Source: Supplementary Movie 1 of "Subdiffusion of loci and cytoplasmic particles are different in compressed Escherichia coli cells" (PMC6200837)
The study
The authors press living Escherichia coli under a pressurised PDMS microfluidic valve and track fluorescently tagged chromosomal loci or, in another strain, cytoplasmic particles, beginning shortly after the pressure is applied.

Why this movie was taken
It is an example of the raw tracking data for one locus, and the same spot was filmed afterwards at reduced pressure as a control for the state of the cells. The strain is Ori2 (MG1655 background), in which a locus near the replication origin is labelled by parB-GFP (green spots, roughly 120 molecules per locus). Cells were grown in M9 with glucose and casamino acids and are under 15 psi. Single panel, wide-field fluorescence, 5 frames per second for 100 s (500 frames). The first 5 frames are overlaid with bright-field images of the same spot, taken before the fluorescence, so cell outlines are added only there. Imaging typically began about 10 s after pressure was applied. No scale bar or clock is visible in the frames supplied.

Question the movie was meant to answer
How do the tagged loci behave over 100 s in cells held under compression?

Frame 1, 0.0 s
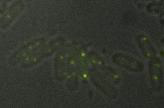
These E. coli cells each carry a chromosome folded with proteins and RNA into a nucleoid, within a cytoplasm crowded with ribosomes and other macromolecules. ParB-GFP gathers on DNA near the replication origin, so each spot marks one origin region, or sister copies too close to resolve. Cells growing quickly in glucose and casamino acids start replication early and usually hold several origins. In uncompressed E. coli, loci jiggle subdiffusively, held back by the elastic DNA polymer and the viscoelastic cytoplasm, and ATP-dependent activity adds to thermal agitation. The valve now squeezes these cells, which could flatten them, expel water and raise crowding. The experiment asks whether the loci still move normally under that load.

Compression probably began about 10 s ago, and the loci are intact as discrete foci. The slender cells at the right edge of the group each hold two separated foci, consistent with replicated, segregated origins. The broad left-hand outline is at least two rods pressed side by side: their ends are staggered here, and bright-field images of the same spot at reduced pressure show them separately. Those later outlines are also narrower by roughly a tenth in the cells that stand clear, which fits cells flattened under the load. The isolated oval cell shows little focal signal, and focus brightness varies, perhaps through ParB loading, origin copy number or depth. One frame cannot reveal mobility.

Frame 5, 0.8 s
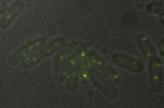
The origin regions hold their places over this first 0.8 s, as expected of loci embedded in a large, crowded nucleoid. The two brightest ParB-GFP foci in the central group keep their spacing, and the paired foci in the slender cells stay paired. A freely diffusing protein would cross much of a cell in this time, so the persistent foci fit ParB held on DNA, even if individual molecules exchange.

This stability does not show that pressure has slowed the chromosome. In untreated, uncompressed E. coli, an Ori2 locus has a mean squared displacement of about 0.004 square micrometres after 10 s, a shift of only about 0.06 micrometres (PMC7522891), and less in one second, so almost no movement should be visible yet. Dimmer foci in the left-hand cells vary in brightness, which could be slight motion in depth or noise rather than ParB leaving. Because the outlines were recorded before the fluorescence, they place foci within cells only approximately and cannot show cells changing shape now.

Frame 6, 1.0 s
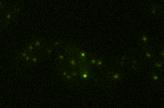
The origin regions keep their places across this 0.2 s step, so the cells show no resolvable rearrangement of their chromosomes. The apparent darkening comes only from the end of the bright-field overlay, not from cells dying or losing ParB-GFP.

Without that background, the left-hand group shows five dim foci in a loose arc, with two fainter ones further along. At least two cells lie side by side there, so the arc is probably an ordinary set of several origins in each neighbour rather than many origins in one undivided cell. The isolated oval cell is also labelled: four faint foci, several times dimmer than those of the slender cells, sit as two close pairs along its length. Four origins in two pairs are what overlapping replication would give, with two segregated origin regions each copied again, although the relation of the spots is not shown. Compression has not visibly gathered the sister origins together. Whether the load restrains locus motion needs much longer tracks.

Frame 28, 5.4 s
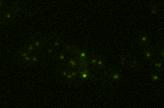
The origin regions stay confined over these 4.4 s, each shifting by no more than about a focus width, and neighbours do not move together in one direction. That argues against cells sliding under the valve or a bulk flow of cytoplasm. The arc of origins in the left-hand cells and the bright central pair keep their arrangement. Loci in uncompressed E. coli are also slow to spread: with subdiffusion, four times longer adds only modestly to displacement, so this confinement cannot yet be blamed on pressure.

One origin focus just left of the bright pair does change: it is nearly round at first, then stretches and stays slanted from about 3 s on. It probably contains two close sister origins, or origins of overlapping cells, shifting relative to each other by local jiggling. Active segregation is possible but not shown. All the foci weaken slightly, more likely from photobleaching or defocus than ParB loss.

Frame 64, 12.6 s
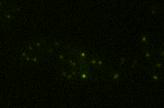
The origin regions still jiggle in place, and over these 7 s a close pair of origins probably becomes resolvable. The slanted ParB-GFP focus just left of the bright pair separates into two dim spots, hinted at by about 10 s and clearest from 11.4 s. This strengthens the earlier reading of two loci rather than one misshapen cluster. They part by only about a focus width, which thermal jiggling on flexible DNA could produce. Steady segregation would have to keep widening the gap, and dimming also makes the split easier to see.

The lone focus right of the bright pair lengthens from a rounder spot into a slanted one from about 7.8 s, so it too may hold two sister origins, though tilt in depth or defocus could look similar. Elsewhere origins shift slightly in unrelated directions, with no drift shared by the group. The dim foci fade while staying put, most simply through photobleaching.

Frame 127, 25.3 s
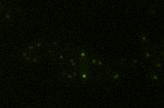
The origin regions remain caged over these 13 s, but they are not equally still. The ParB-GFP foci in the left-hand arc keep their order, yet the origin at its inner end, nearest the central group, has crept about half a focus width from its first position while others in the arc hardly moved. A sliding cell would carry its neighbours along, so this is probably slow wandering of one chromosomal region. The upper bright focus has not moved measurably. Known elastic tethering by the DNA polymer and drag from crowded cytoplasm would keep such shifts small; compression may tighten the cage, but only comparison with uncompressed tracks could show that.

The close pair left of the bright foci gives a useful test: having opened by about 11 s, its gap now holds near one and a half focus widths. Steady segregation should have kept widening it, so a local loosening by thermal or ATP-assisted jiggling is more likely. The lone focus to the right becomes rounder again by the end, so two sister origins there remain unproven.

All foci dim together in place, as expected when GFP bleaches, so faint loci become harder to localise.

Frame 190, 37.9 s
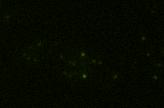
The origin regions are still caged almost 38 s into the recording. The two brightest ParB-GFP foci keep their spacing, and the left-hand arc holds its order, though its inner-end origin has now wandered about two thirds of a focus width from its start while its neighbours have moved little. The close pair left of the bright foci stays about one and a half focus widths apart with its slant unchanged. The pair neither closes nor continues to part, which fits two loci on tethered DNA better than active segregation.

The clearest trend is loss of signal in place. Bright and dim foci in different cells have all fallen to roughly half or two thirds of their early strength at similar rates, as bleaching predicts and as local release of ParB from particular origins would not. With only about 120 ParB-GFP molecules per locus, the weakly labelled origins sink towards the noise first in any single frame: the arc, the oval cell's foci and the small cluster beside the lower bright focus. Fading therefore does not mean that origins were lost, but weaker signal adds localisation error that could mimic motion.

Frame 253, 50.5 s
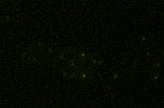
The origin regions are still caged about halfway through the recording, but inside their cages some are rearranging. The close pair left of the bright foci changes most. Between about 39 and 46 s its axis swings by some 40 degrees, from a slant to nearly one spot above the other, while the gap stays near one and a half focus widths. Both spots are still there at the end, though single frames may show only one. Two origins moving independently on flexible DNA would turn like this; segregation along a cell axis should lengthen the gap instead.

In the cluster of three dim foci beside the lower bright focus, which probably shares that cell, the middle origin has drifted nearly a focus width towards its right-hand neighbour. The arc's inner-end origin also keeps creeping outward. The two brightest ParB-GFP foci barely move, and no direction is shared. The load has therefore not made these chromosomes flow, collapse or freeze completely, but confinement alone does not show that it slowed them.

Fading continues at the same rate in every cell, so dim origins flicker near background in single frames.

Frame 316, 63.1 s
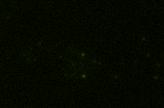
The origin regions remain caged past one minute of recording, with no visible late release or collapse under the load. The two brightest ParB-GFP foci keep their spacing to within a small fraction of a focus width. Confinement that lasts this long fits loci tethered within an elastic nucleoid, but whether compression tightens the cage needs uncompressed tracks.

The slow wandering continues in particular loci. In the cluster beside the lower bright focus, the middle origin is now more than a focus width from where it began, and its gap to the right-hand neighbour has shrunk by about a third. The close pair left of the bright foci still consists of two spots, with its gap unchanged and its axis tilted a little back towards the earlier slant.

The two foci right of the upper bright one, separate since the start, lie slightly closer together. They come and go in single frames but both persist in place in averages, so their fading is gradual bleaching and not sudden loss. The brightest loci give the most precise tracks. They also move least, and unusually strong labelling may mark clumped or anchored ParB, so they may not represent the other origins.

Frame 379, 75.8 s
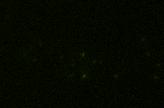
The origin regions stay caged to about 76 s, with no delayed escape or shared drift under the load. The two brightest ParB-GFP foci keep their spacing and dim in step, as expected if both are bleaching under the same light and neither is moving out of focus. The upper one looks elongated in this frame, as the lower did once near 65 s; such brief changes are probably noise. The surviving foci in the slender cells also stay within about half a focus width of their first sites.

The two origins right of the upper bright focus both remain, faint in single frames but at nearly their original separation. The arc's inner-end origin is now about one focus width from its starting point, the largest clear excursion in that group, while others in the arc are still within a small fraction of a focus width. Neighbouring loci therefore differ in freedom, perhaps through local DNA packing, replication state or contact with the envelope. The other dim foci come and go in place, so gaps in their tracks probably reflect too few unbleached GFP molecules rather than ParB leaving DNA.

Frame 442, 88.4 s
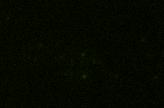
The origin regions are still caged at 88 s, and the cells show neither late release nor collective flow. The two brightest ParB-GFP foci keep nearly the same spacing. The lower one sits about a fifth of a focus width from its first position, more than localisation error, so it does move a little; the upper one shows no net movement. The upper focus is compact again from about 80 s, supporting the view that its elongation was noise.

The two origins right of the upper bright focus appear alternately in single frames, more often the farther one up to about 82 s and the nearer one afterwards. Both remain when frames are averaged, so this is flicker of two dim loci near the noise and not one locus jumping. The close pair left of the bright foci likewise keeps both spots, upright and still about one and a half to two focus widths apart. In the slender cells some foci sink into background while others persist in place, consistent with continued bleaching.

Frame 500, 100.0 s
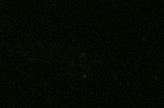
The origin regions remain caged to the end of the recording, so 100 s under load brings no visible escape, collapse or shared flow. The lower bright ParB-GFP focus stays in place and its stretching near 98 s reverses. The upper one is faint in the last frame but has only dimmed in step with its partner, and both keep about a fifth to a quarter of their early signal. The slender cells' foci and the left-hand arc are almost undetectable in single frames, yet averaging the last few seconds still shows them, with the arc in its original order. The origins have therefore bleached, not vanished.

In uncompressed E. coli, loci subdiffuse with an exponent around 0.4 (PMC7522891), so a hundredfold longer wait increases typical displacement only about 2.5-fold. Long confinement is therefore expected even without pressure. Whether compression tightens the cage must come from measured displacements in comparable uncompressed cells. The same cells, filmed afterwards at reduced pressure, later lengthen and multiply, so this load and illumination did not kill the group.

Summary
Each E. coli chromosome is a long elastic polymer folded into a nucleoid within crowded cytoplasm, and ParB-GFP reports where its origin regions lie. Under the valve, these origins stayed caged for 100 s, but unequally. The upper bright focus hardly moved and the lower shifted by about a quarter of a focus width. The inner-end origin of the left-hand arc crept about a focus width by 76 s while arc neighbours barely moved. Left of the bright pair, one focus stretched by 3 s and opened into two spots by about 11 s. Their gap then held near one and a half focus widths to the end, apart from a swing of their axis between about 39 and 46 s. In the cluster beside the lower bright focus, two origins drew closer instead. Some loci parted and others approached, which favours local wandering over segregation.

Every focus faded from the start, bright or dim, mostly with a time constant of 45 to 60 s, as bleaching predicts. By 100 s single frames show little beyond the bright pair, but averages still reveal the arc and most other origins. No collapse, escape or shared flow appeared.

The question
Partly. The loci stay within roughly one to one and a half focus widths of their first positions for 100 s, with differences between neighbours and no shared drift. Single-frame tracks of the dim foci become unreliable after about 40 to 60 s; averaging extends them but hides fast jiggling.

The movie alone does not show whether compression slows the loci, because uncompressed loci also subdiffuse and spread little. If a focus is about 0.25 micrometres wide, the median 10 s displacement here is about 0.03 to 0.04 micrometres, below the 0.06 or so reported for Ori2 in untreated cells (PMC7522891). That hints at slowing, but the scale is a guess, the compressed video may damp motion and the microscopes differ. Matched uncompressed cells, with localisation error removed, are needed.

The reduced-pressure recording of the same spot shows these cells narrower, then lengthening and multiplying over about 5 h. That fits cells flattened but alive under load; it does not test locus motion.

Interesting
First, several cells seem to hold four origins as two pairs: the isolated oval cell has two close pairs of faint foci (clearest averaged over 1 to 20 s), and the central cell probably holds the opening pair plus two of the cluster. Two segregated origin regions, each copied again, would give this. The count in the oval cell is fairly certain, the relation is not. A terminus label and membrane stain in synchronised cells would test it.

Second, neighbouring origins differ in freedom: the arc's inner-end origin moved about a focus width while others in the arc barely moved. The difference is clear. Local DNA packing, replication state or envelope contact could cause it. Two labelled loci per chromosome, tracked with less bleaching, would distinguish these.

Third, the two brightest foci are among the least mobile, the upper one almost fixed. They may be clumped ParB or loci anchored near a cell end, or strong labelling may only make their tracks less noisy. Confidence is moderate. An independent origin label would show whether they mark DNA at all. They should not stand for the other loci.

